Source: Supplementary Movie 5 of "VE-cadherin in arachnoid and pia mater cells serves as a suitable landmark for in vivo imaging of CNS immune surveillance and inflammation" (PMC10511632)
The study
The authors use two-photon microscopy in living, anaesthetised reporter mice to view the layers covering the brain and spinal cord, and to test how these layers affect the spread of molecules and immune cells, in health and neuroinflammation.

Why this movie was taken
It is one of the tracer experiments in healthy animals. A female VE-cadherin-GFP knock-in mouse is imaged through a cervical spinal cord window, shown as a cross-section with the dura mater at the top. Blue is second-harmonic signal from collagen type I, in the dura and just beneath the pia mater. Green is VE-cadherin-GFP at cell junctions, used as the landmark for arachnoid mater (upper), pia mater (lower) and vessel walls. The subarachnoid space lies between arachnoid and pia. Red is TRITC-BSA (about 66 kDa), infused into the cisterna magna (2.5 µl at 1 µl/min) starting 5 min after imaging begins. Clock in h:min:s; last frame about 50 min. Scale bar 50 µm. A title card comes first.

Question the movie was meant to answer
Where does the tracer go over time in relation to the meningeal layers, and does the tissue layout change?

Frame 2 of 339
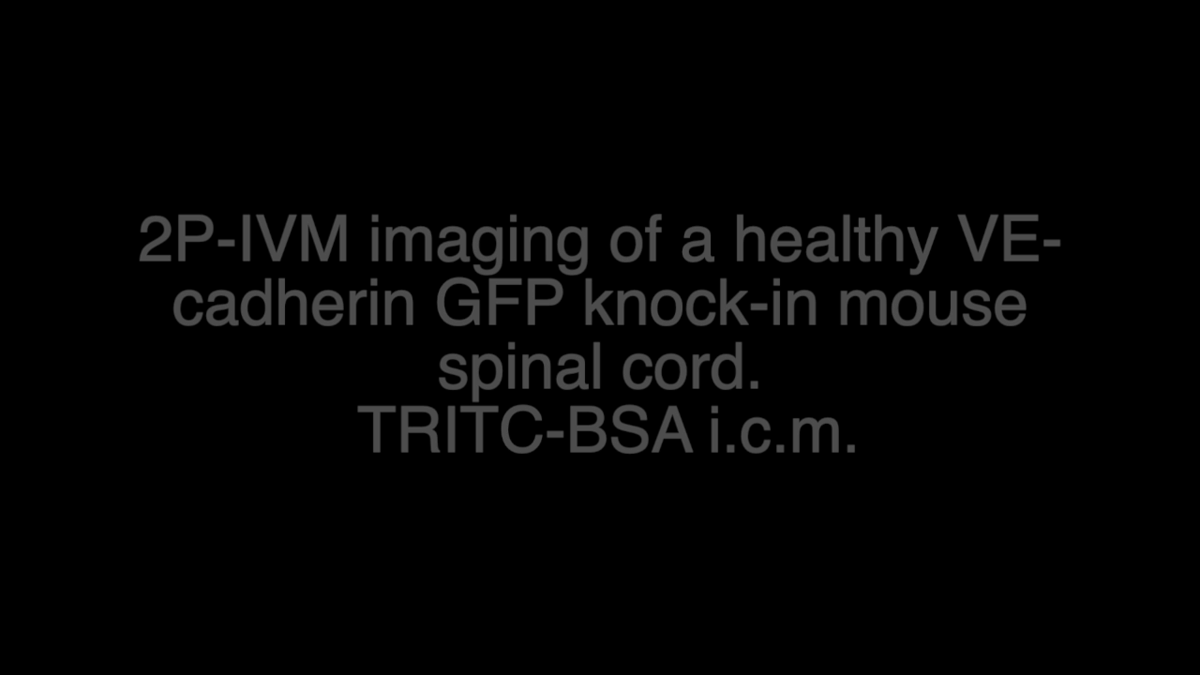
The meninges wrap the spinal cord in layers that divide fluid compartments. The outermost, the dura mater, is rich in collagen type I, which gives the second-harmonic signal, and in other work its vessels are leaky to proteins. Beneath it lies the arachnoid mater, whose barrier cells are known to be sealed by tight junctions and also carry VE-cadherin at their contacts. Cerebrospinal fluid fills the subarachnoid space below, down to the pia mater on the cord surface, with its own thin collagen layer. VE-cadherin-GFP marks junctions of arachnoid, pia and vascular endothelium, so it locates the layers but does not itself report how tight they are.

The experiment adds TRITC-BSA, an albumin-sized protein, to the fluid at the cisterna magna. Pulsation and bulk flow should carry it down to the cervical cord. If the arachnoid holds, tracer should stay out of the dura; whether the pia lets it into the cord is the second test. Infusion also adds volume, which could widen the subarachnoid space.

This frame is only the title card, confirming a healthy animal and the intracisternal route. No tissue is visible, so the baseline layout and the state of the barriers remain to be seen.

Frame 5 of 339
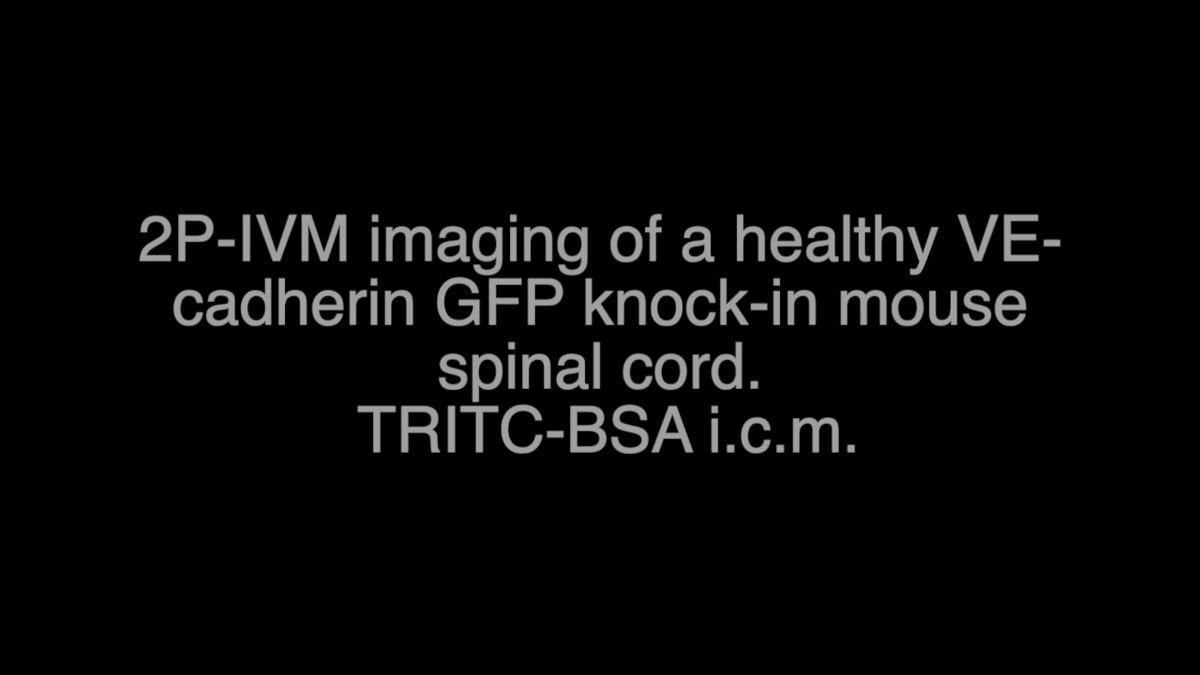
The meninges are still out of view: only the title card is on screen, so this interval says nothing about the cord, its barriers or the tracer, and no experimental time can be read from it.

The first tissue frames will matter because imaging begins 5 min before the infusion, which makes the animal its own control. In that window the arachnoid and pial VE-cadherin-GFP lines should give the resting depth of the subarachnoid space, and any signal in the TRITC channel before infusion must be autofluorescence or bleed-through rather than BSA. Later tracer has to be judged against that background. The resting spacing likewise sets the reference for any widening, although breathing, heartbeat or slow drift of the cord under the window could also shift the layers, so a true change would have to alter the distance between arachnoid and pia, not just move both together.

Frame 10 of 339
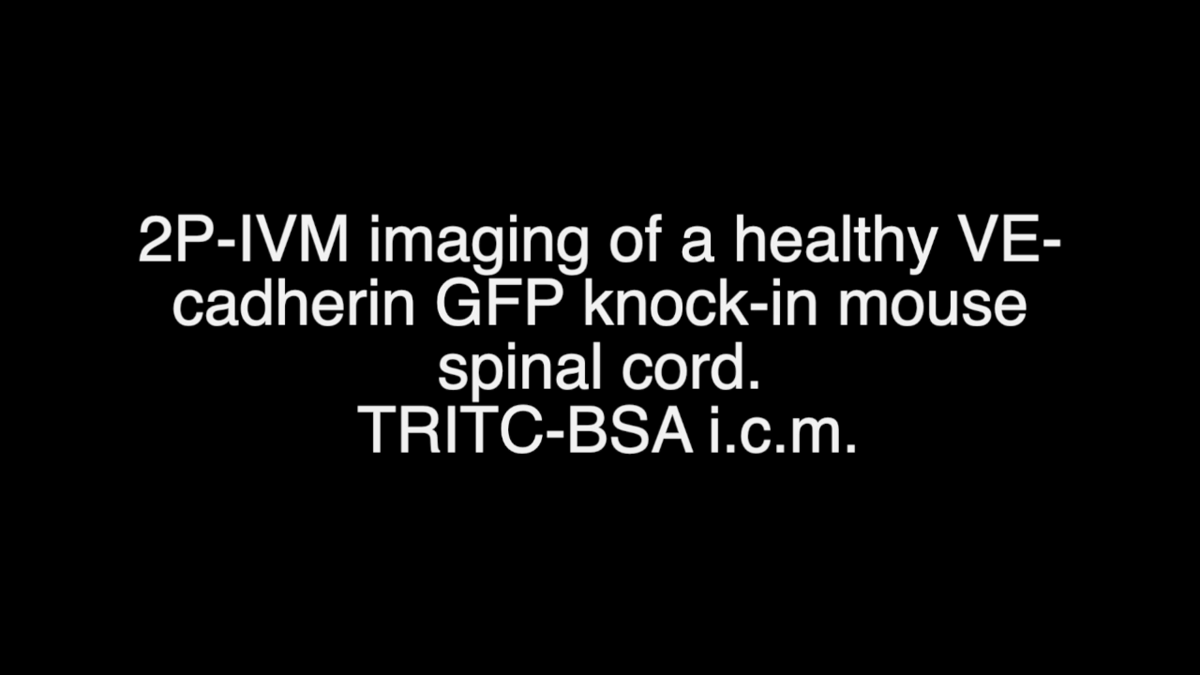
The cord and its meninges are still hidden behind the title card, so nothing can be said yet about the resting layers, the fluid space or the tracer.

One point will help in reading what follows. Albumin is the main plasma protein and is also present at low levels in cerebrospinal fluid, so TRITC-BSA stands in for a natural large solute whose passage between cells depends on how well they are sealed. If it later appears in the dura, a leak across the arachnoid would not be the only explanation: in other work, cerebrospinal fluid solutes also leave along nerve roots and lymphatic routes, and tracer could escape at the infusion site. A leak through the local arachnoid should begin as signal next to that layer and spread outward, whereas tracer arriving by another route need not show that gradient.

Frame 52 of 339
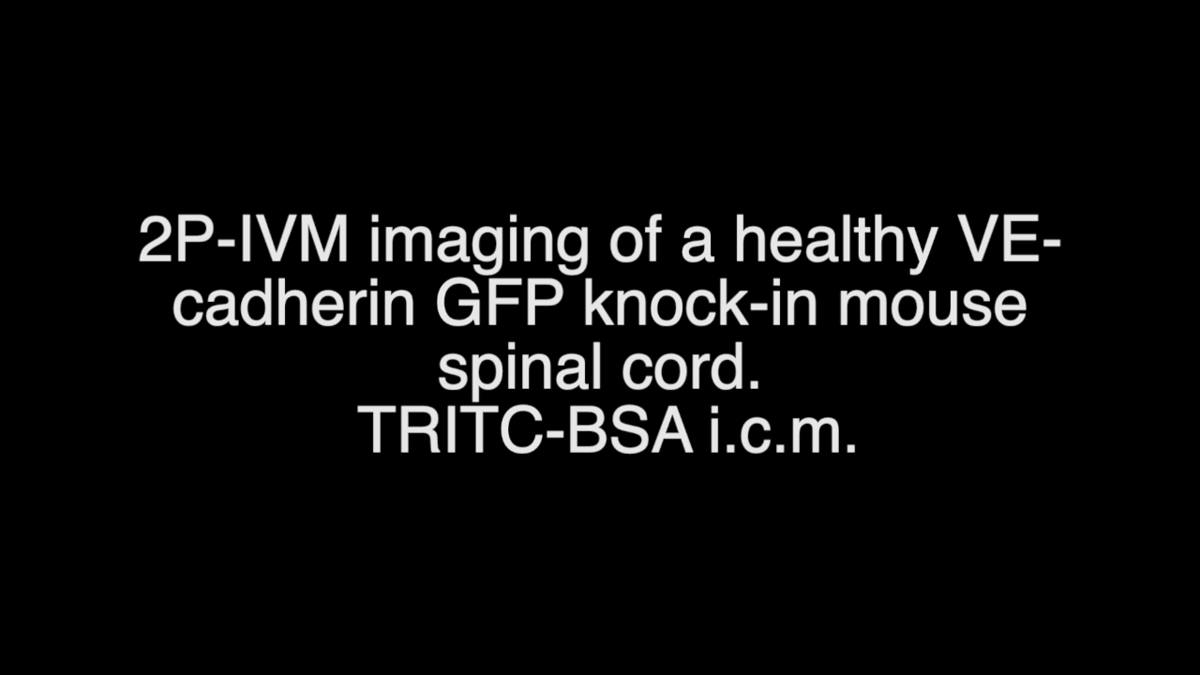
The meninges have still not come into view; the title card fills this whole interval, so nothing has been learned about the resting layers, the subarachnoid space or the tracer, and no experimental time has been shown.

One expectation can be set for the second barrier. The pia is generally thought to be less tightly sealed than the arachnoid, but beneath it lie a basement membrane and the astrocyte endfeet of the glia limitans, which in other work slow large solutes entering the cord. If TRITC-BSA does pass below the pial VE-cadherin-GFP line, its pattern will therefore matter: a diffuse band would suggest slow passage across the surface, whereas streaks along penetrating vessels would suggest entry through perivascular spaces. Signal loss with depth in two-photon imaging could make weak entry look like exclusion.

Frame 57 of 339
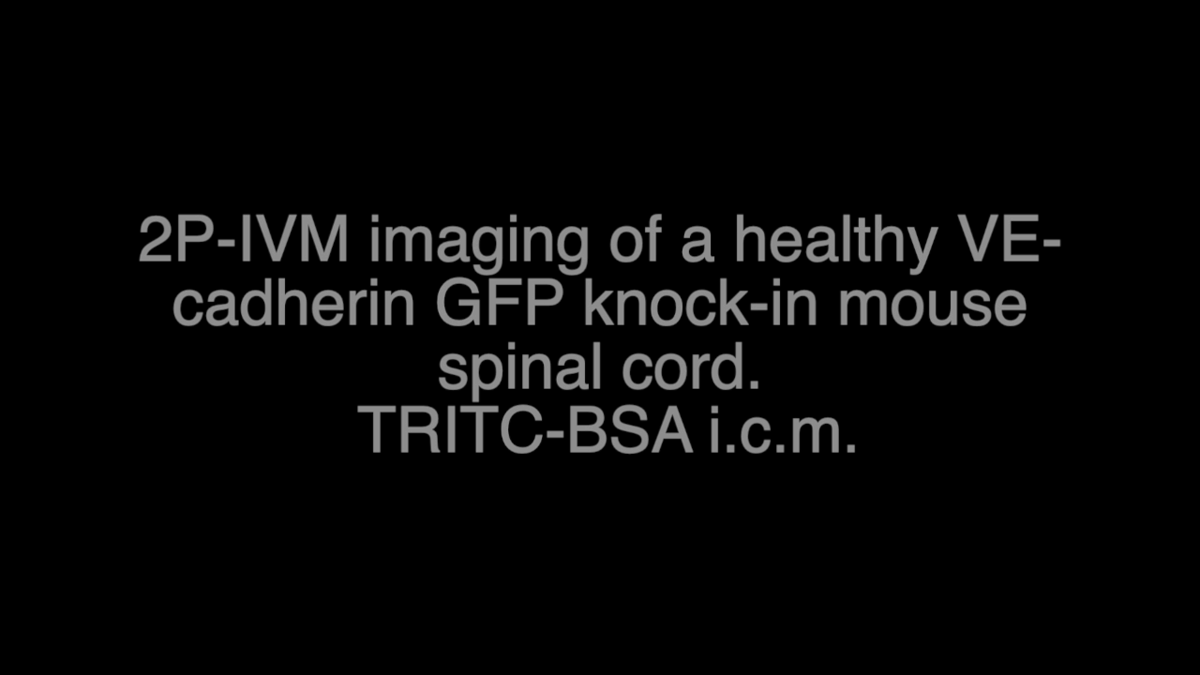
The cord and its meninges are still unseen: the title card is only fading out, so this interval carries no information about the layers, the fluid space or the tracer, and the dimming is an edit rather than a loss of any fluorescence.

Once tissue appears, the timing of tracer arrival will need care. The pump delivers 2.5 µl in about 2.5 min, a substantial addition to a mouse cerebrospinal fluid volume usually put at roughly 35 to 40 µl. TRITC-BSA that reaches the cervical subarachnoid space during those minutes would probably be pushed there partly by the infusion itself, whereas its later spread or decline would better reflect natural mixing and clearance. Any widening between arachnoid and pia caused by added volume should likewise begin with the infusion and relax as fluid drains.

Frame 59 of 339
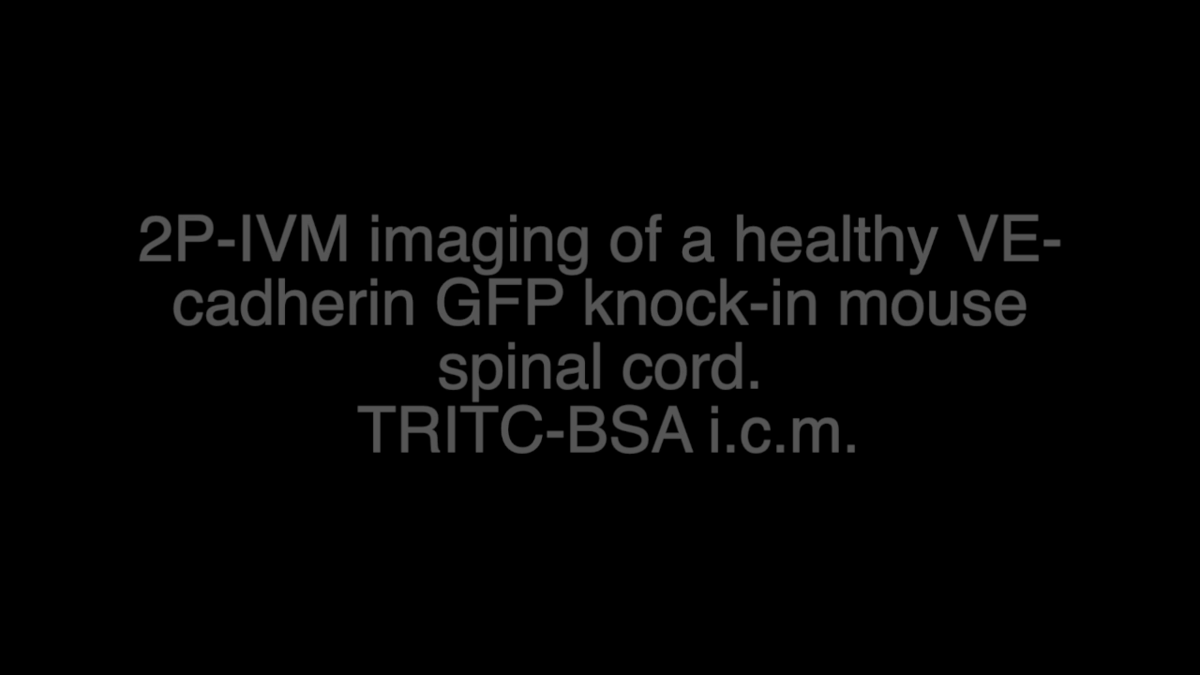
The cord and its meninges remain out of view while the title card continues to fade, so this interval adds nothing about the resting layers, the subarachnoid space or the tracer.

When tissue appears, the VE-cadherin-GFP signal will need sorting, because endothelial cells carry the same junction protein as arachnoid and pial cells. Continuous sheets seen edge-on should be the two membranes, whereas rings or paired short lines would more likely be vessel walls cut across or along their length. The distinction matters for the tracer: TRITC-BSA is placed in cerebrospinal fluid, not blood, so vessels crossing the subarachnoid space should at first stand out as unlabelled lumens within labelled fluid. Tracer filling those lumens later would probably mean it had drained into the circulation, although dilution in plasma could leave it too faint to see.

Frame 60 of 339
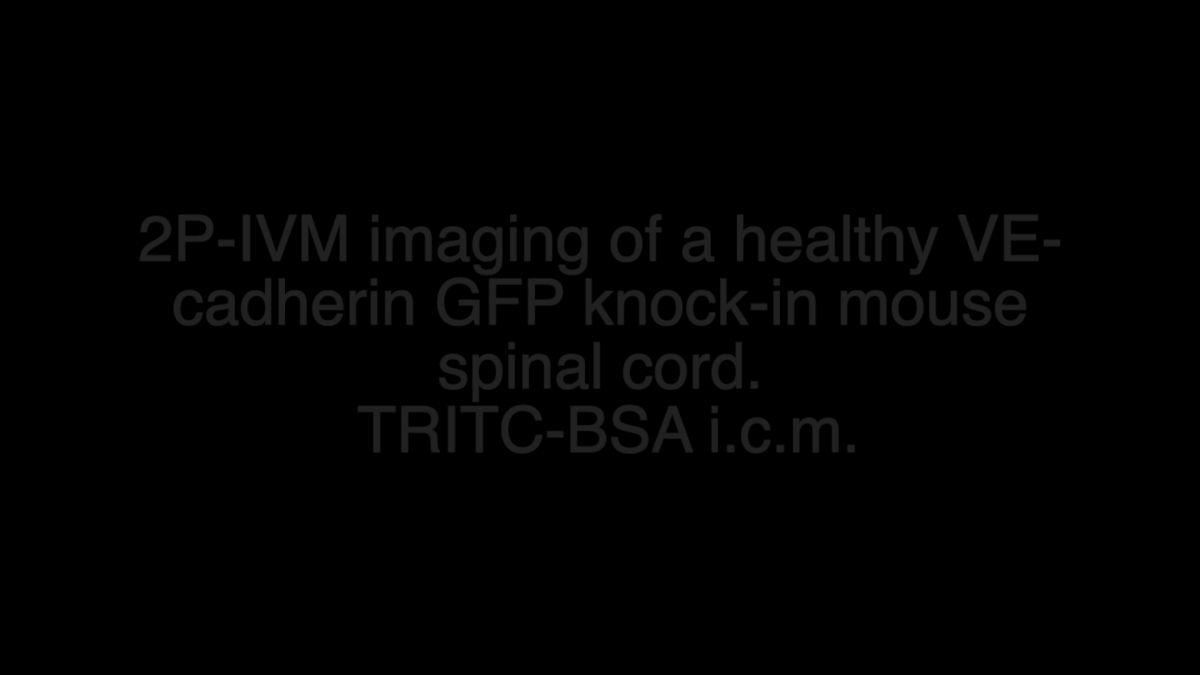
The cord and its meninges are still out of view; the title card has almost faded to black, so the resting layers, the subarachnoid space and the tracer remain unobserved and no experimental time has passed on screen.

One further distinction will matter once tissue appears. Arachnoid and pia are joined by fine trabeculae, and resident macrophages are known to sit in the subarachnoid space and along its vessels. These cells take up proteins readily, so TRITC-BSA could later gather into bright, fixed spots while the surrounding fluid clears. Such spots would probably report uptake by cells rather than free solute, and a spot lying close to the arachnoid or pial VE-cadherin-GFP line should not be read as a leak across it. Free tracer should instead form a smooth band that follows the fluid space.

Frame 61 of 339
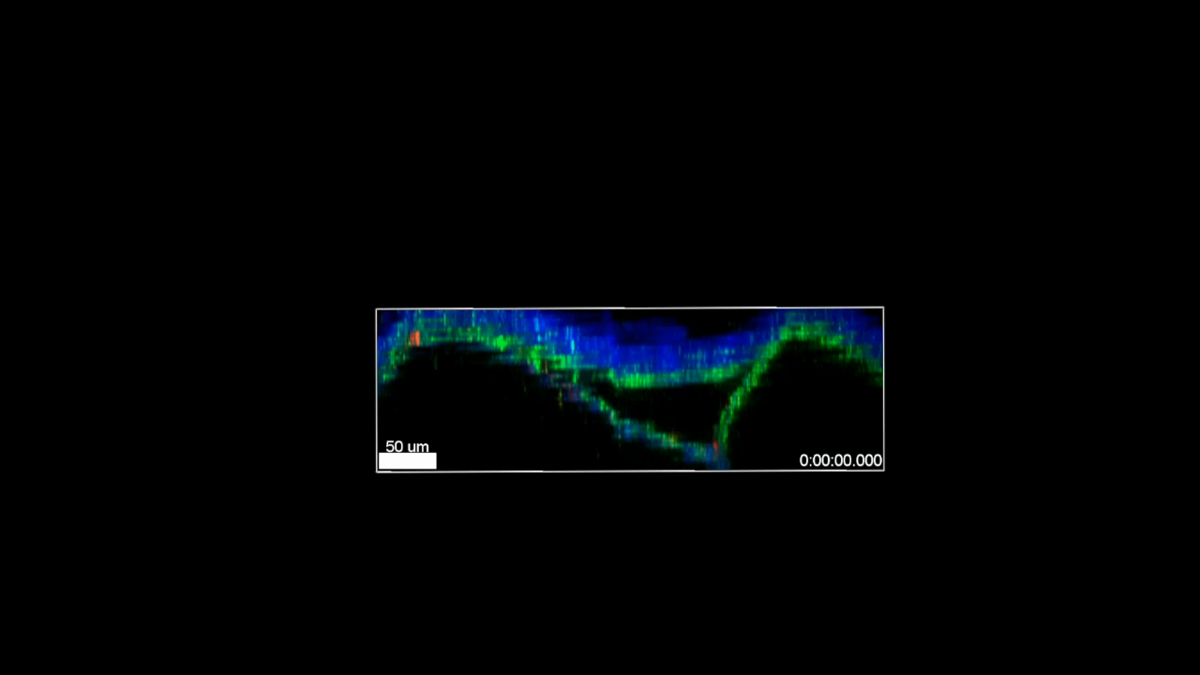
The resting meninges are now visible at time zero, before infusion. The collagen-rich dura forms the roof, with the arachnoid's VE-cadherin-GFP line directly beneath it. The pia slopes down with the cord surface, backed by its own collagen, to the foot of a steep GFP-positive wall that has far less collagen signal and rounds over a dark interior. That wall most likely belongs to the large dorsal midline vein, about 130 µm wide in the mouse cervical cord (PMC5387098); in another movie from this study, a vessel of this shape fills with intravenous dextran. Arachnoid, pia and vein enclose a roughly triangular pocket, up to about 55 µm deep. Over the cord's shoulder beside it the two membranes lie too close to separate, partly because two-photon imaging blurs along depth, so fluid there may be only a thin film.

The pocket is dark, as expected for cerebrospinal fluid without tracer. A short GFP-positive strand spans its narrow end, possibly a trabecula or vessel wall.

Spots in the TRITC channel, within the fused layers, along the pia, at the vein's foot and faintly beneath the pia, precede infusion. They are probably autofluorescence or bleed-through, and cannot later count as leak.

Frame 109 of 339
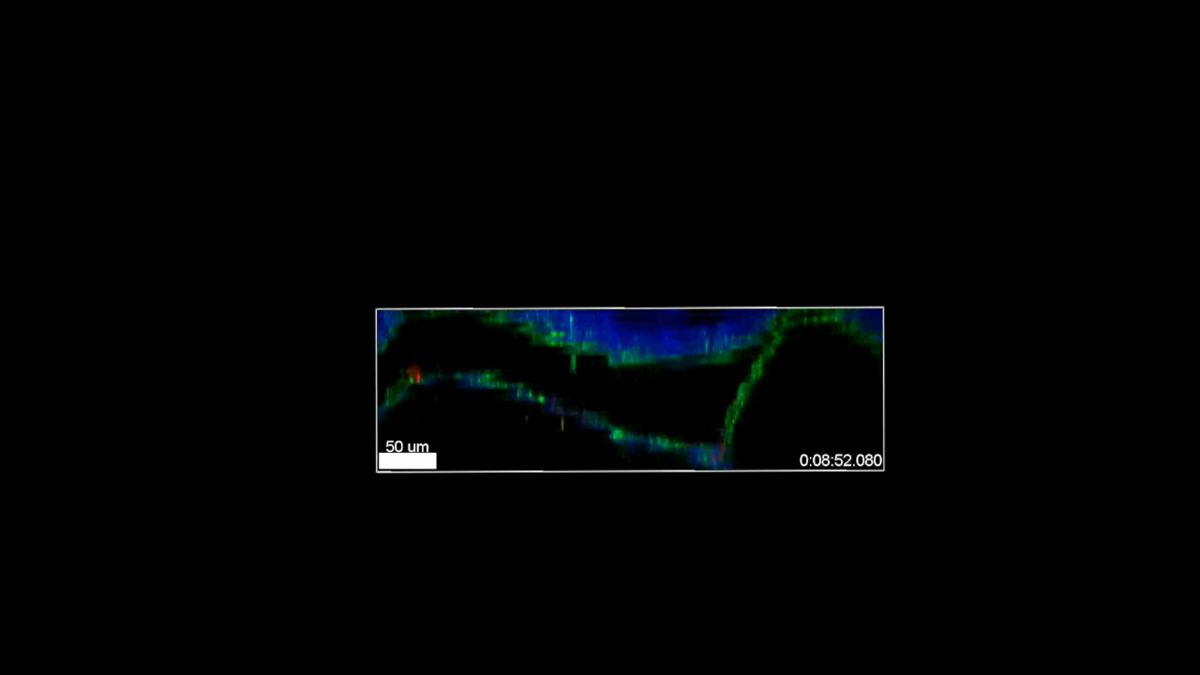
The infusion appears to be inflating the subarachnoid space before its tracer arrives. The layers kept their resting arrangement through 4:26; by 5:54 they had risen together and parted only slightly. By 7:23 the pia over the shoulder had dropped roughly 25 µm while the arachnoid and dura rose, partly out of the imaged volume. Membranes that had seemed fused stood about 45 µm apart, and nearly 60 µm by 8:52; in the pocket beside the vein their separation grew from about 47 to 73 µm. Opposite movement of the membranes argues against simple drift. Added fluid pressure probably lifts the compliant dura-arachnoid and presses the cord down. The dorsal vein rises under the roof without visible separation from the arachnoid, so it may be tethered there.

The gap stays dark: pressure travels through fluid almost at once, whereas TRITC-BSA must be carried by flow and mixing. The GFP-positive strand rises with the arachnoid, its lower end now free of the pia in this section.

The bright TRITC spot in the formerly fused layers sinks with the pia, so it belongs there.

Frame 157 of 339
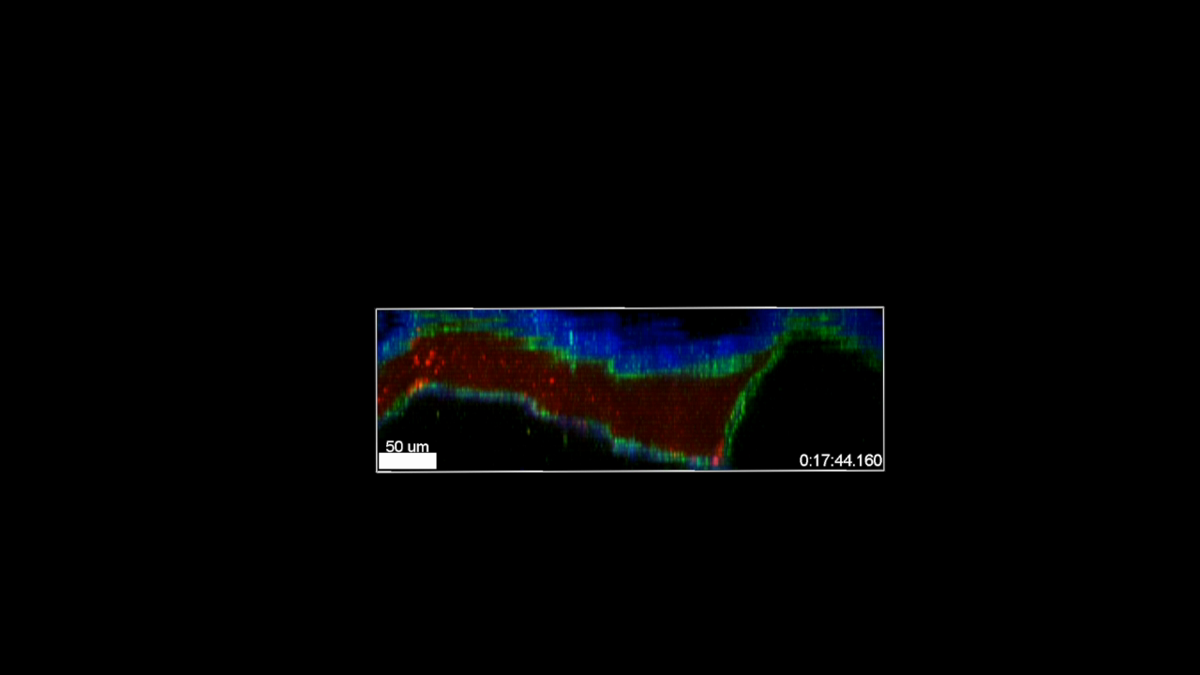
TRITC-BSA has now reached the cervical subarachnoid space and filled it. A faint, even haze appears at about 11:49, some 4 min after the pump should have stopped, and strengthens steadily through 17:44. Diffusion would take many hours to carry albumin millimetres, so cerebrospinal fluid flow and pulsatile mixing probably delivered it. The roof settles back into view and the separation eases by roughly a tenth, to about 54 µm over the shoulder, so a little added volume may have moved on, but most of the widening remains.

The tracer stops sharply at both membranes. Free albumin could cross 50 µm of fluid in under a minute, yet the dura stays dark for six, and depth cannot explain darkness in the shallower layer, so the arachnoid probably blocks it. The cord beneath the pia is dark too, although fluid lying equally deep in the pocket is clearly labelled. Depth alone therefore does not explain it, though cord scatters light more than fluid. The pia, perhaps with the glia limitans, probably also excludes albumin.

Fluid tapers between the arachnoid and the dorsal vein, whose lumen stays dark, so any tracer reaching blood is too dilute to see. Bright specks within the fluid could be aggregates, cellular uptake or noise.

